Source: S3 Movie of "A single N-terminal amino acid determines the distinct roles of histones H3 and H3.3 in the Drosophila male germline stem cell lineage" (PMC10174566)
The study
The authors swap the one N-terminal tail residue that differs between H3 and H3.3 (position 31), express the tagged mutant histones in the early germline of the fly testis, and examine germline stem cells (GSCs) and their divisions.

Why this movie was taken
It follows a male GSC expressing mutant H3A31S (alanine 31 changed to serine) under nos-Gal4, in a dissected adult testis. A heat shock switches the tag from EGFP to mCherry, so old H3A31S is green and new H3A31S is red; H3A31S movies were acquired 22-30 h after heat shock. Left panel: merge; middle: old H3A31S in grey; right: new H3A31S in grey. Asterisk: hub, the somatic cells to which GSCs attach. Dashed outlines are drawn on the images. Spinning disc confocal, reconstructed from 10 optical sections at 1 µm intervals, one frame per 5 min. The printed clock (minutes, metaphase = 0) runs from -40 to 05. Scale bar 5 µm.

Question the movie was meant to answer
How are old and new H3A31S distributed in a GSC as it divides, and how much of each goes to each side?

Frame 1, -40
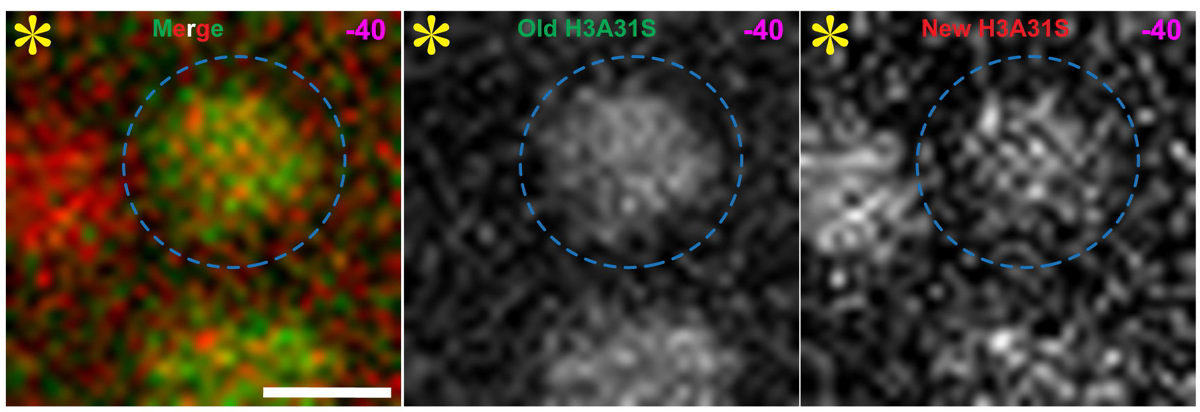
A male germline stem cell (GSC) sits beside the hub, whose somatic cells provide signals and adhesion that maintain it. It normally divides asymmetrically: the hub-side daughter stays a GSC, while the one displaced away becomes a gonialblast and starts differentiating. In earlier work on wild-type histones, old H3 went preferentially to the GSC and new H3 to the gonialblast, whereas H3.3 was shared more evenly. H3A31S gives H3 the H3.3 residue at position 31, so this division tests whether that single tail residue matters to the asymmetry. Heat shock recombined the transgene, so EGFP marks histone made before the switch and mCherry histone made after it; canonical H3 is loaded mainly during S phase.

At -40 the GSC is in interphase, probably G2, which takes 9-12 h of a 12-16 h cycle in these cells (PMC9640340). Old H3A31S fills a broad, rounded nucleus with no condensed chromosomes, ringed by histone-poor cytoplasm inside the outline. New H3A31S overlaps it but is grainier, so neither population is clearly segregated yet. A neighbouring nucleus also carries both. On the hub side lies a body of roughly nuclear size, about 5 µm across where visible, with strong mCherry-channel signal and old histone no higher than background. Because nos-Gal4 drives the transgene in early germ cells, it could be a germ-cell nucleus that now holds only new histone; an autofluorescent somatic cell is the alternative, and this movie cannot decide.

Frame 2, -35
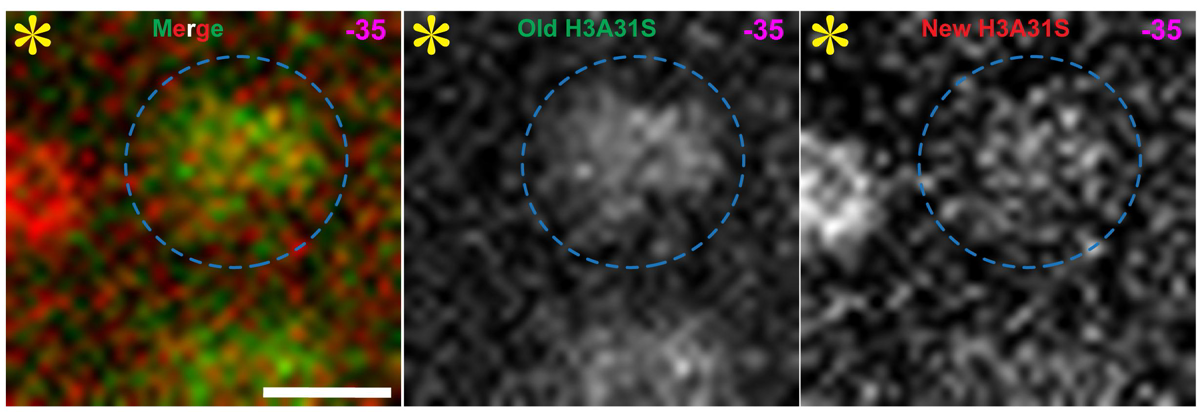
The GSC is still in interphase, probably G2, with no visible start to chromosome condensation. Old H3A31S still fills a broad nucleus. It looks a little patchier than five minutes earlier, but the change is within the noise, so I would not call it early prophase. New H3A31S remains faint and scattered through the same region, and neither population has a consistent side. That fits both being incorporated across the genome, although at this resolution overlap in the nucleus cannot show whether old and new histones sit on the same chromatid.

The clearest change is outside the GSC: the mCherry-rich body on the hub side shows a smaller, brighter profile and has drawn back from the GSC's edge by about 1.5 µm, still with no detectable old histone. A change this quick is more likely movement of that cell or a change in focus than new histone synthesis, and says nothing about inheritance by the GSC.

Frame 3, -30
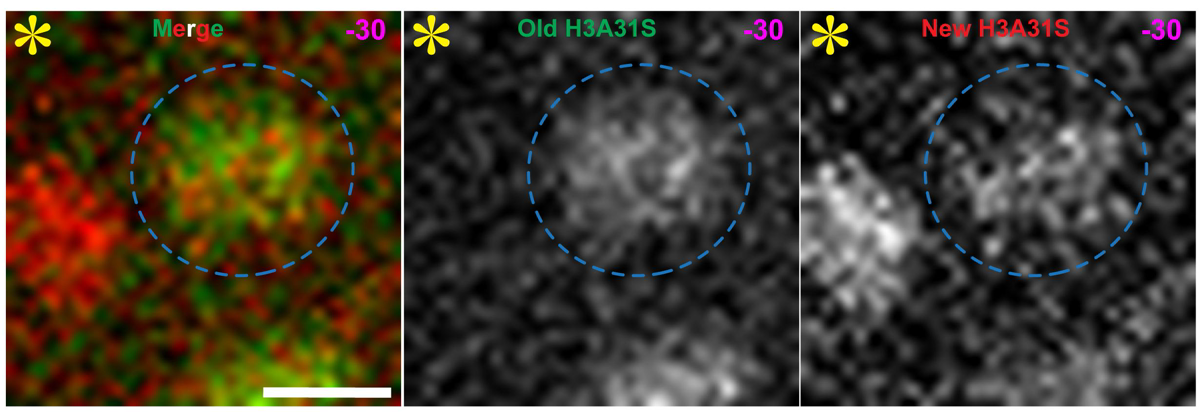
The GSC is still in interphase, probably G2, and has not visibly begun to condense its chromosomes. Old H3A31S again fills a round nucleus of unchanged extent. It is still slightly patchy, as at -35, but the patches have not sharpened into threads or drawn together, so they are weak evidence for prophase. A darker spot within the old-histone signal could be the nucleolus, where histone is sparse, but it is close to noise. New H3A31S looks a little clearer across the same nucleus. Its clumps have no stable side, and 30 minutes before metaphase the chromatids would not yet be separating in any case.

The mCherry-rich body on the hub side is back to roughly nuclear size and now lies closer to the GSC, reversing its earlier retreat. The neighbouring nucleus has shifted in a similar direction, so tissue movement or a change of focal depth probably contributes. The body still has little old histone, and its identity remains unresolved.

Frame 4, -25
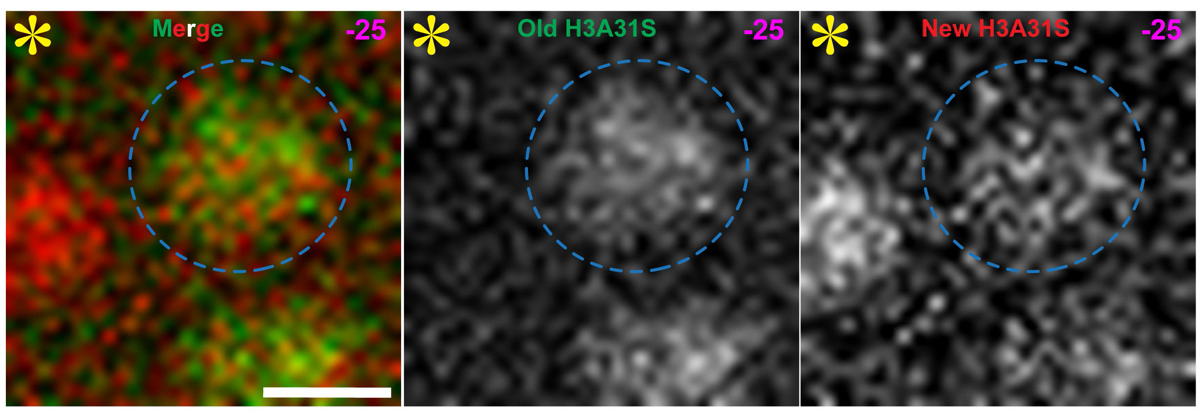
The GSC is still in interphase, probably late G2, and shows no chromosome condensation 25 minutes before metaphase. Old H3A31S remains spread through a broad, rounded nucleus, with no threads or compact clumps that would mark prophase. It looks slightly stronger on the side away from the hub, but a tilt this weak in an intact nucleus could be uneven chromatin density or noise, and is not evidence of segregation. New H3A31S is again faint and granular across the same region. The darker spot I tentatively called the nucleolus at -30 is not clearly recognisable now, so that reading loses support.

Around the GSC, the mCherry-rich body has pulled back slightly from the GSC, while the neighbouring nucleus, carrying both histones, has come further into view and closer to it. Their differing shifts suggest local cell movement or focal change rather than simple drift of the whole field. The body's back-and-forth position still gives no sign of a directed process.

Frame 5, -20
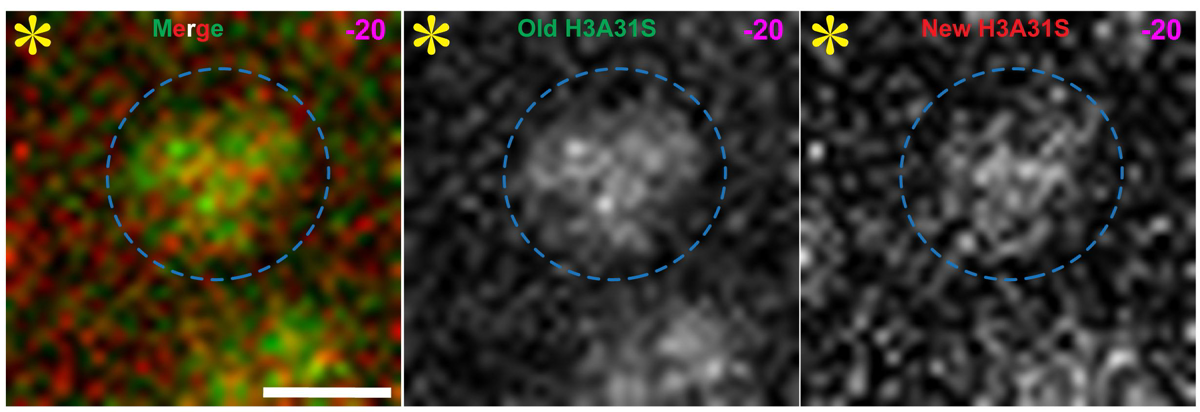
The GSC has still not visibly begun to condense its chromatin. Old H3A31S shows several brighter clumps with dimmer gaps, and new H3A31S looks denser through the middle of the same nucleus, but the old histone is no more uneven than at -30 or -25 and fills just as broad a nucleus. Early prophase is possible 20 minutes before metaphase, yet the clumps would have to persist or sharpen into compact chromosomes before I would call it. The strongest old-histone clumps no longer lie on the side away from the hub, so the slight tilt at -25 was not a stable asymmetry. Both histones still occupy largely the same territory, as expected while sister chromatids are held together.

The mCherry-rich body beside the GSC has almost vanished within five minutes, leaving only weak signal at the field edge. That is too fast for ordinary histone turnover, so it probably moved out of the imaged volume. The GSC has shifted by about 1.5 µm, slightly nearer the hub, while the neighbouring nucleus has stayed nearly in place.

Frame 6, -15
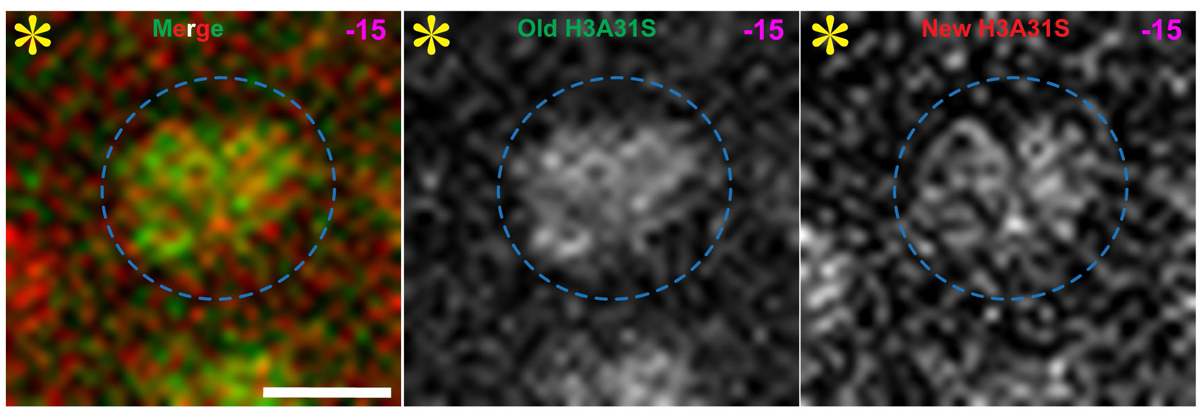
The GSC shows no chromosome compaction 15 minutes before metaphase. If anything its chromatin spreads over a slightly broader, more elongated area, the opposite of chromosomes gathering inward, so late G2 and early prophase cannot be told apart here. The histone-bearing region has a more uneven, lobed edge against the cytoplasm, and the old-histone clumps at -20 have evened out, leaving mainly one stronger patch at the nuclear edge. Those clumps were therefore not stable condensed chromosomes.

New H3A31S traces short arcs around dimmer gaps, as condensing chromatin might, but old H3A31S barely shares this fine pattern, so it could be noise in the weaker signal. The cleft in new H3A31S is not sister separation, since the cell is still 15 minutes from metaphase. Both lobes contain both histones, so there is no sign yet of a sided distribution.

The mCherry-rich body has partly reappeared on the hub side, still with little old histone, supporting its movement out of and back into view rather than loss of protein. The neighbouring nucleus has shifted partly out of the field, again suggesting tissue or focal movement.

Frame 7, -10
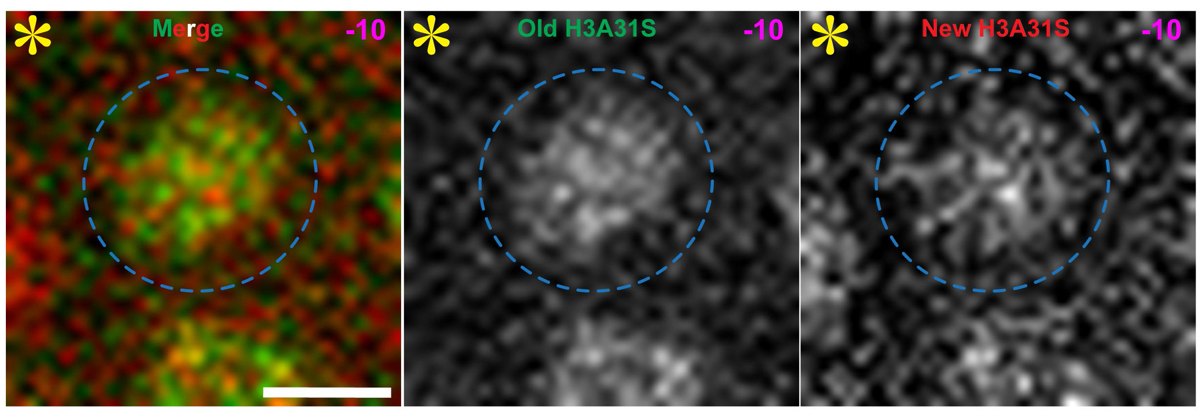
The GSC's chromosomes still cannot be told apart 10 minutes before metaphase, so prophase is plausible by the clock but not shown by the chromatin. Old H3A31S fills a rounder, narrower territory of fine grains than at -15. This could reflect chromatin gathering inward, but it only returns the nucleus to its extent earlier in the movie, so rotation or focus explains it as well. The two lobes and the cleft in new H3A31S at -15 are gone, so they were not lasting signs of condensation.

New H3A31S now has one bright spot near the nuclear centre that old histone does not match equally. It might be a dense chromatin region enriched in new histone, but one spot in so noisy a channel could be chance. Both histones otherwise share the nucleus with no consistent hub-side bias.

The neighbouring nucleus has come further into view, its old histone partly ringing a dimmer interior, possibly a nucleolus. The mCherry-rich body stays partly in view at the field edge, only slightly dimmer.

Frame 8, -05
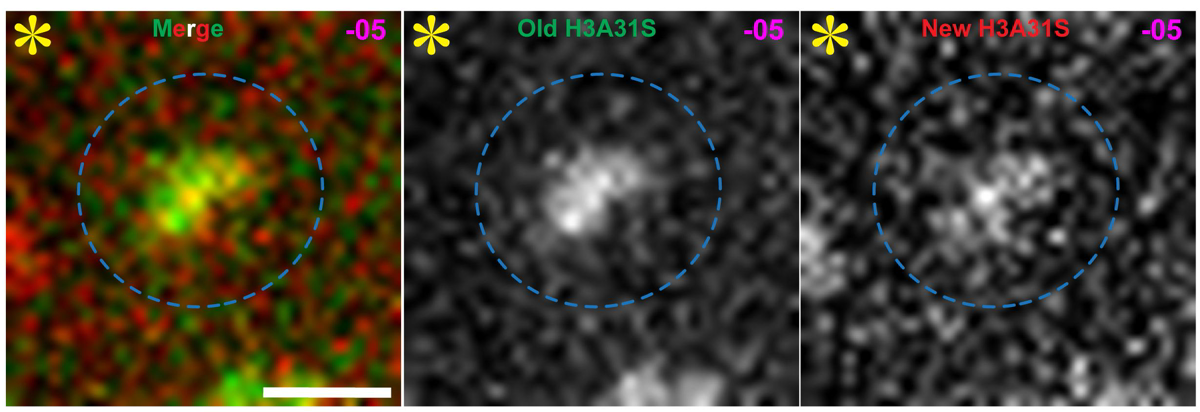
The GSC has entered mitosis unmistakably, compacting its chromosomes and gathering them into a short bar, probably in prometaphase. Old H3A31S, spread across a round nucleus at -10, is now concentrated in a brighter mass about 4 µm by 2.5 µm, less than half its former area, with histone-poor cytoplasm widened around it. Most of the visible compaction fell within these five minutes. Rising brightness is expected when the same histone is packed into less volume and need not mean more protein.

New H3A31S compacts together with the old: the two fill nearly equal areas of the same bar. This matters because in wild-type H3 GSCs old-histone chromatin condenses more and earlier than new, and the two become separable from late G2 to M phase (PMC9134767). H3A31S shows no such clear mismatch here, though the new signal is noisy.

The bar lies almost at right angles to the line from the hub through the GSC, as expected if the unlabelled spindle is aligning toward the hub. Old histone is stronger at one end and new spreads a little more toward the other, but this slight mismatch runs along the bar rather than between the prospective daughter sides. It therefore does not predict unequal inheritance.

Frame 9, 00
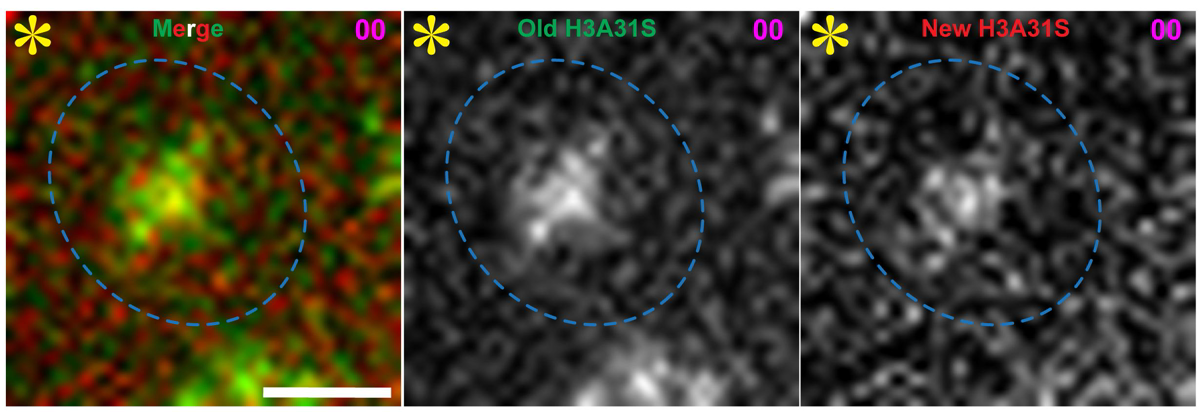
The GSC has reached metaphase by the authors' clock, when each chromosome's sister chromatids are normally held together under tension from opposite spindle poles. Its histone-bearing chromosomes remain one mass, with no gap between prospective daughter sets. Old H3A31S still runs roughly across the hub axis, but more raggedly than at -05, with short projections, one pointing away from the hub. These could be chromosome arms or a tilted plate; early anaphase is not supported without two separating sets. The drawn cell outline now lengthens along the hub axis, fitting a hub-oriented division, although the spindle is unlabelled.

New H3A31S is strongest near the centre of the same mass, where old histone is also strong, and covers about the same area, so old and new chromatin remain equally compact. The end-to-end mismatch at -05 has not persisted, so it was probably noise or chromosome rearrangement. Inheritance cannot be judged until the sisters separate.

The neighbouring nucleus, cut by the field edge, now has brighter patches of old histone, and another histone-bearing body has appeared at the field edge away from the hub. Both suggest that tissue or focus is shifting. The mCherry-rich body on the hub side has faded from view.

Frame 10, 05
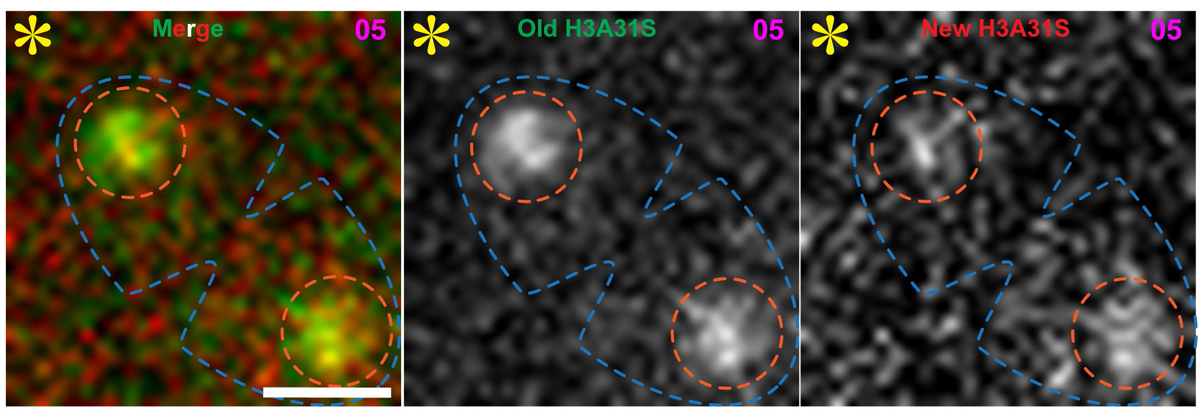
The GSC has separated its sister chromatids and is in late anaphase or telophase, with two compact chromatin masses about 11 µm apart along the hub axis. The hub-side set is the prospective GSC, the far set the prospective gonialblast. They lie almost at right angles to the former chromosome bar, as sisters pulled off a hub-oriented spindle should. The drawn outline pinches between them but stays open, suggesting cytokinesis is under way and unfinished.

Old H3A31S is shared nearly evenly: after subtracting background, the hub-side set carries about 0.9-1.1 times as much as the far set. That differs from the strong old-to-GSC bias reported for wild-type H3. New H3A31S reaches both sets but leans toward the gonialblast set, where it is both broader and about 1.5-2 times stronger in total. The direction is the one reported for new wild-type H3, but in so noisy a channel, with background uneven around the two sets, it is not a firm bias. Even old-histone sharing suggests that residue 31 matters, but one division cannot establish it.

The far set moved about 8 µm, the hub-side set about 2.5 µm, and the neighbouring nucleus has gone from its previous place. Tissue drift could explain both, but pairing these sets as sisters rests partly on the authors' outline.

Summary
A GSC normally divides asymmetrically beside the hub, renewing itself and producing a gonialblast. Here old and new H3A31S report where histone made before and after the tag switch goes. From -40 to -10 the GSC showed no visible chromosome compaction, with both histones spread through one broad, rounded nucleus and no lasting sidedness; it was probably in G2 and then an early prophase that the texture cannot reveal. By -05 old and new H3A31S had compacted together into a short bar across the hub axis, with most of the visible change since -10. At 00, metaphase by the authors' clock, they were still one mass, equally compact, as expected before sisters part. By 05 two compact sets lay about 11 µm apart along the hub axis, inside a pinched but open drawn outline, indicating late anaphase or telophase. Both sets carried old and new H3A31S. The movie ends before completed cytokinesis or any sign of daughter fate.

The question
The movie answers this partly. Frame 05 is the only one that shows inheritance: old H3A31S is shared nearly evenly, the hub-side set carrying about 0.9-1.1 times the far set after background subtraction. The same estimate gives about 1.3-1.5 in the paper's wild-type H3 GSC movie, in the old-to-GSC direction. New H3A31S reaches both sets but is about 1.5-2 times stronger in the gonialblast set. That lean is not firm: the channel is noisy, the H3.3S31A movie, which its authors call symmetric, shows a similar skew, and in the wild-type H3 movie this estimate does not recover the expected new-to-gonialblast bias. So old H3A31S behaves more like H3.3 than like H3, while new H3A31S is unresolved. Exact ratios need sums through the raw volume, and the role of residue 31 needs many divisions with matched H3 controls.

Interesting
1. Old and new H3A31S condensed together, and late, between -10 and -05. At -05 and 00 new histone covered about 1.1 times the area of old, close to the H3.3 movie (0.9-1.1) and below the wild-type H3 GSC movie (about 1.5). In wild-type H3 GSCs old-histone chromatin condenses more and earlier (PMC9134767), so residue 31 may also affect this step. The H3.3 and H3.3S31A movies compact in the same five minutes, so the timing is probably normal at this sampling. Confidence in equal compaction is moderate, given noise; faster, sharper imaging of many cells with a DNA marker would tell.

2. The far chromatin set moved about 8 µm after metaphase, the hub-side set about 2.5 µm. Hub anchorage or an asymmetric spindle could cause this, but so could drift. The 11 µm separation is wider than at 05 in the companion movies (about 4-9 µm), and the neighbouring nucleus vanished from its place about 3 µm from where the far set appeared, so mistaken pairing is possible. Similar compactness and an axis at right angles to the former plate favour sisters. Tubulin and membrane markers with a wider field would test it.

3. A body of nuclear size beside the GSC was rich in mCherry-channel signal but had no detectable old histone, and it came and went. Similar bodies flank the GSC in the H3.3S31A movie. It could be a germ cell that now holds only new histone, as germline-specific nos-Gal4 would predict, or an autofluorescent somatic cell. Its presence is clear, its identity is not. Vasa and somatic-marker staining, plus testes lacking the transgene, would distinguish these.

